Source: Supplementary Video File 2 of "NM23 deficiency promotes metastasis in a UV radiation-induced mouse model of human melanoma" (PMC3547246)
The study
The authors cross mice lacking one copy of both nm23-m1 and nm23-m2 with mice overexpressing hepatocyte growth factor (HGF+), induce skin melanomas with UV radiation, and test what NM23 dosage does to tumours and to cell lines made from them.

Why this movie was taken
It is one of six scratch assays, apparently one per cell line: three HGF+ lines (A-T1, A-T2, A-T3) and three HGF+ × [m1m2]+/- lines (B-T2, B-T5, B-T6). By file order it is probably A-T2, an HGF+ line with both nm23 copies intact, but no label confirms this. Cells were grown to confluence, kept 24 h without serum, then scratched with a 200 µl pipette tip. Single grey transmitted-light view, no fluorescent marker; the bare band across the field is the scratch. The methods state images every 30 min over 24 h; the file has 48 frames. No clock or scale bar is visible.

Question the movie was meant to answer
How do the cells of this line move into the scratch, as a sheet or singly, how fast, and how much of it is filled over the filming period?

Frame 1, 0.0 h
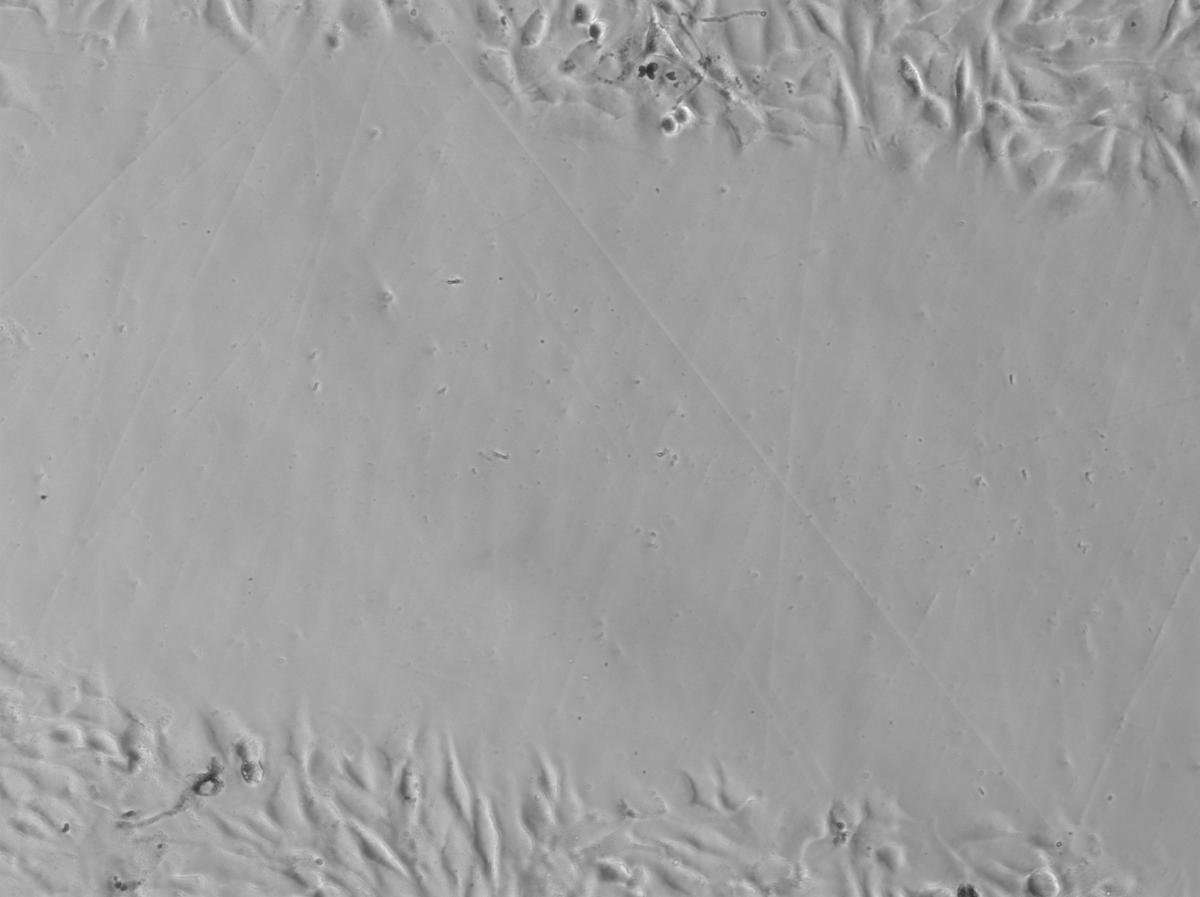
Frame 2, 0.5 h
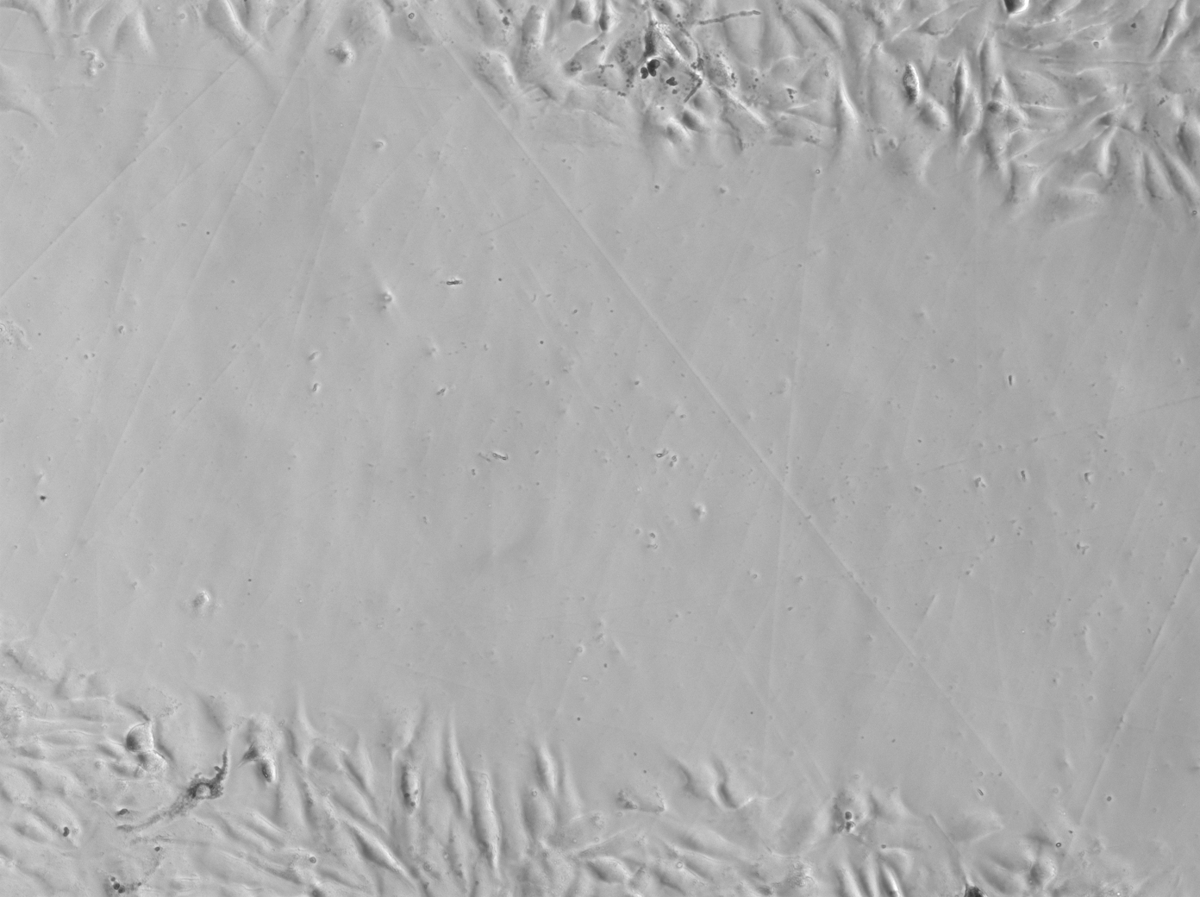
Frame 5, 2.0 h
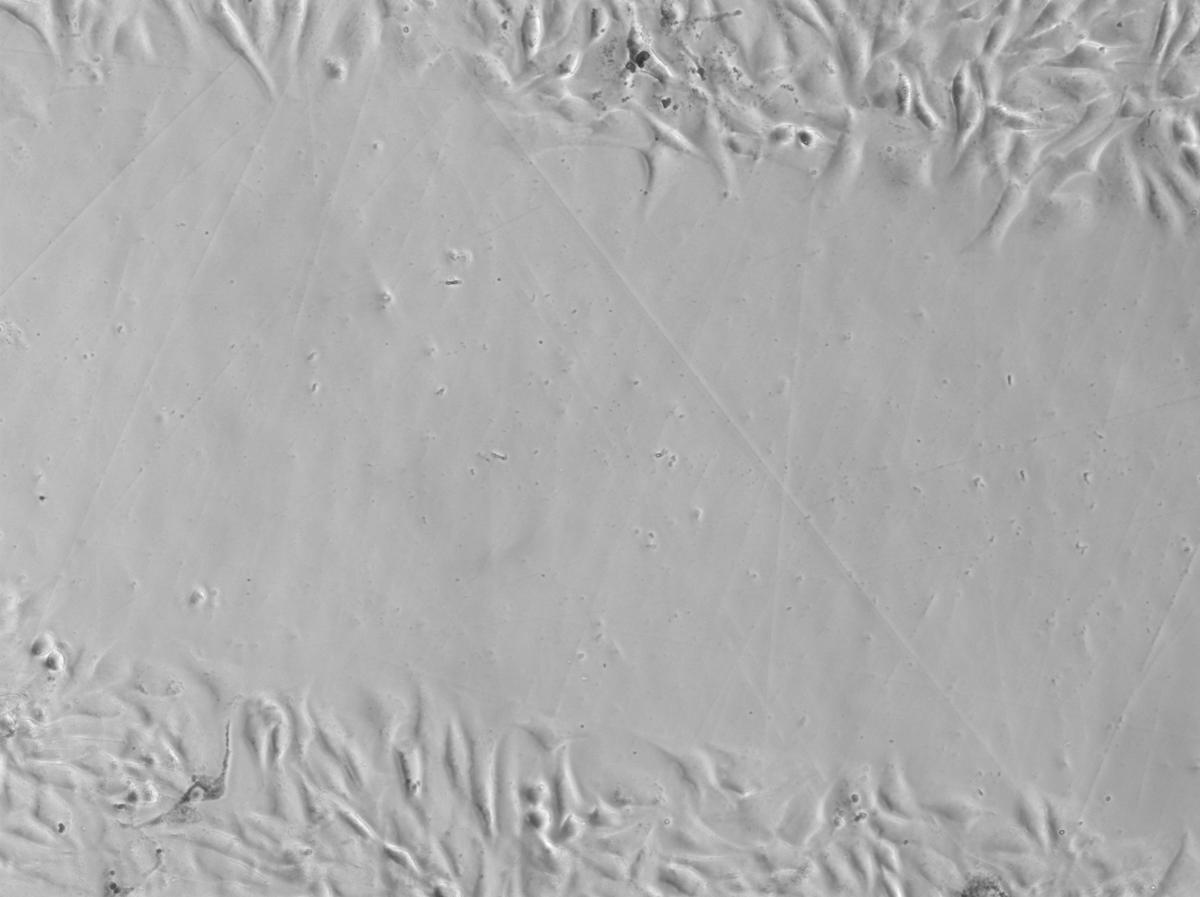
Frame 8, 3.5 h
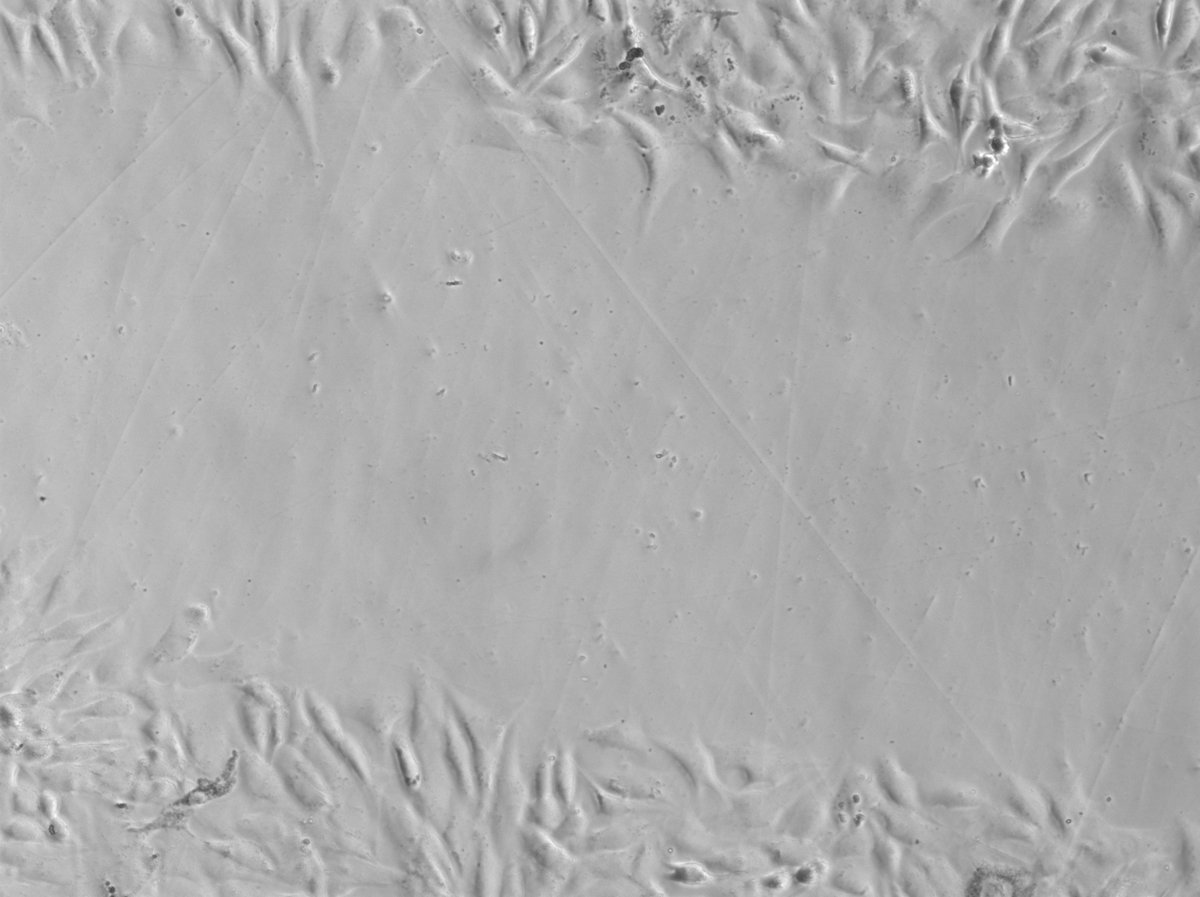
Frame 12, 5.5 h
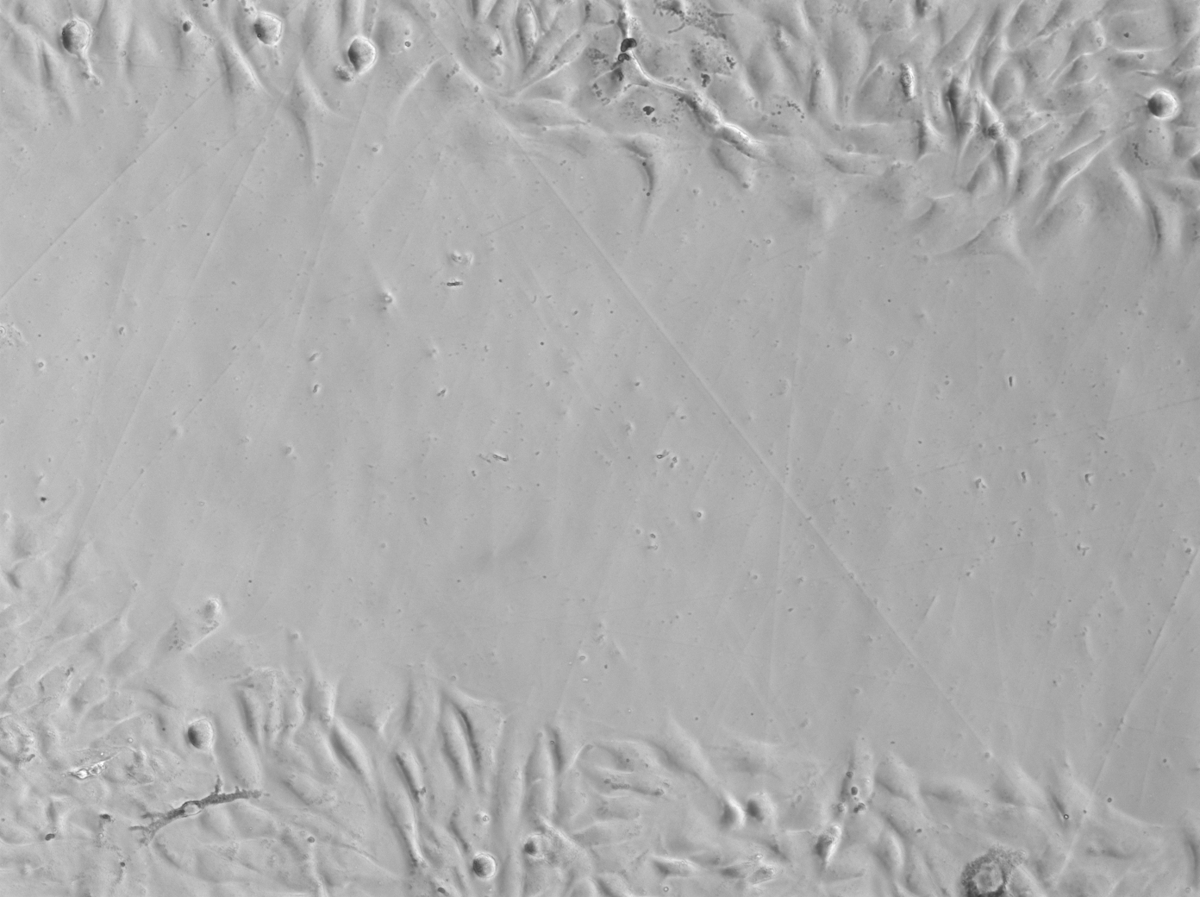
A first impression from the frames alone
A leader cell that outruns its neighbours stops after separating, while the contacted front keeps moving. Frames: the speck marks this cell's position well. It is fixed for about 7 h, is picked up by a cell, and moves steadily into the gap from about 9 to 18 h, including through a likely division near 13 h. It then stays almost still from about 18 h to the end, when the carrying cell lies ahead of and apart from its neighbours and looks thin and faint. Over the same hours the connected front moves at one of its fastest rates. The notes record a near stall at 19 h but not that it lasts to the end. Established: single mesenchymal cells can migrate without contacts, so permanent arrest is not the default expectation. Inference: persistence in this line may depend on neighbours (contact inhibition of locomotion, paracrine HGF, secreted matrix), or the cell may be failing after serum starvation. A contact requirement would alter the 'individually moving' reading. This is one cell.

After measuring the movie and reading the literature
Detached edge cell runs, flattens, then pauses
One melanoma cell at a scratch edge divided, and one daughter crawled ahead while detached and paused only about four hours later, so its stop was not triggered by losing contact, although why it paused is untested.

The cause of this pause is untested. No dye, cell-cycle marker or sparse culture is available, and my one group test, optical flow around 15 divisions, did not show a clean burst and stop. What can be settled is the order of events in one cell.

The dark speck lies on bare dish until about 6.5 h, is taken up by a broad, faint edge cell, and is carried slowly until that cell divides at 13 h. One daughter keeps it, becomes long and thin, and moves into the gap until about 18 h. From frame 38 it shifts only 6.2 px in 5 h; drift is about 3 px per axis. The trajectory and the late stall are real.

The timing does not fit a stop caused by separation. A gap opens at about 14-14.5 h. The daughter pauses for an hour, then runs 42.5 px in 2 h while detached. Its highest speeds came slightly earlier, just after division. It stalls about four hours after separation, while a flat neighbour extends toward its tail and reaches it. Returning contact did not restart it.

At the stall the cell flattens: local contrast halves, and it resembles its slow, contacted mother. A left-border cell, partly out of view, and one daughter pair in MOESM8 look similar. These are three events chosen by eye, and here only one of the two daughters ran. A post-division run is published for embryonic dermal mesenchyme, and I favour it at about 45%. Plain intermittency is close behind: 18-41% of contacted front segments advance 10 px or less in any 5 h. Failing health cannot be excluded, though there is no rounding or blebbing.

Sibling movies give both outcomes. A mostly isolated MOESM8 cell moved 299 px net in 20.5 h, MOESM10's leader advanced after its tether parted (by eye), and MOESM12 cells crossed alone. But MOESM8 tracks 13 and 23 and MOESM10 track 0 were isolated and slow. Isolation therefore does not always stop cells in these assays; a weaker or delayed effect in this line remains possible.

The paper reports slow adherent masses, occasional single cells and short tracks for HGF+ lines (Fig. 5), not this cell or any link between speed and division. This is a real one-cell event with a mistaken trigger and probably an ordinary explanation; interest is low.

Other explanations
(1) Random intermittent migration of a slow line, about 30%. For: 18-41% of contacted front segments advance 10 px or less in any 5 h; the paper reports minimal migration and short trajectories for HGF+ lines; the flow test shows no clear division timing. Against: orderly flattening with the stall.
(2) Cell failing or dying, about 10%. For: contrast near bare substrate (4.1 vs 3.0); body activity 1.7x bare, within the bare-disc range 0.74-2.62. Against: no rounding, blebbing or detachment, spike and lamella persist; a moving flat neighbour has similar relief (2.9-4.4). Not excluded without a dye.
(3) Contact needed for sustained movement, about 10%. For: some isolated HGF+ cells are slow: MOESM8 tracks 13 and 23 (median 5 h displacement 10 and 8 px), MOESM10 track 0 (33 px in 23.5 h); a delayed effect is not excluded by one cell. Against: this cell ran while detached and stayed still as contact returned; MOESM8 track 10, mostly isolated, moved 299 px net in 20.5 h, every 5 h window at least 60 px; MOESM10's leader moved on after its tether parted at about frames 42-44 (by eye, 2-3 h only); MOESM12 cells crossed alone (other genotype).
(4) Speck dropped while the cell left, about 3%. Against: it stays on the dark body and jitters 1.0/1.6 px rms vs 0.4/0.2 px for one fixed reference; a second reference failed (3-4 px).

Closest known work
PMC10553821 (opened): newly divided embryonic dermal mesenchymal cells separate, often pause briefly, migrate fast and persistently for about 180 min, then return to low motility. Same: division, separation, 1 h pause, run, low motility. Differs: tracked populations in embryonic skin, versus one UV-melanoma daughter on plastic running to about 5 h after division. Left as new: only a possible example in this cell type. PMC3547246 (opened): the source, slow HGF+ lines with short trajectories. PMC4509518 (not opened; opening): contact inhibition of locomotion, where free migration slows on contact, opposite in sign to the reader's idea. PMC4994501 (not opened; abstract): collectives respond better to cues than isolated cells; epithelial.

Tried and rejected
Automated isolated-cell tracking: usable by eye-check for some tracks in MOESM8, 9 and 10; in MOESM11 mostly debris, in MOESM12-13 few usable cells, so no group statistics. MOESM10 track 2 is not the leader, whose movement was judged by eye only. The texture-based front in columns 60-130 misses faint flat cells and jumps when the leader attaches or detaches, so it was excluded. Optical flow after 15 rounding events did not establish burst-and-stop. One of two fixed-debris references failed. Activity as a viability test was inconclusive. Searches for leaders stopping on detachment and for density dependence found no direct match. All 40 calls are used, so no further test could be run for this revision.

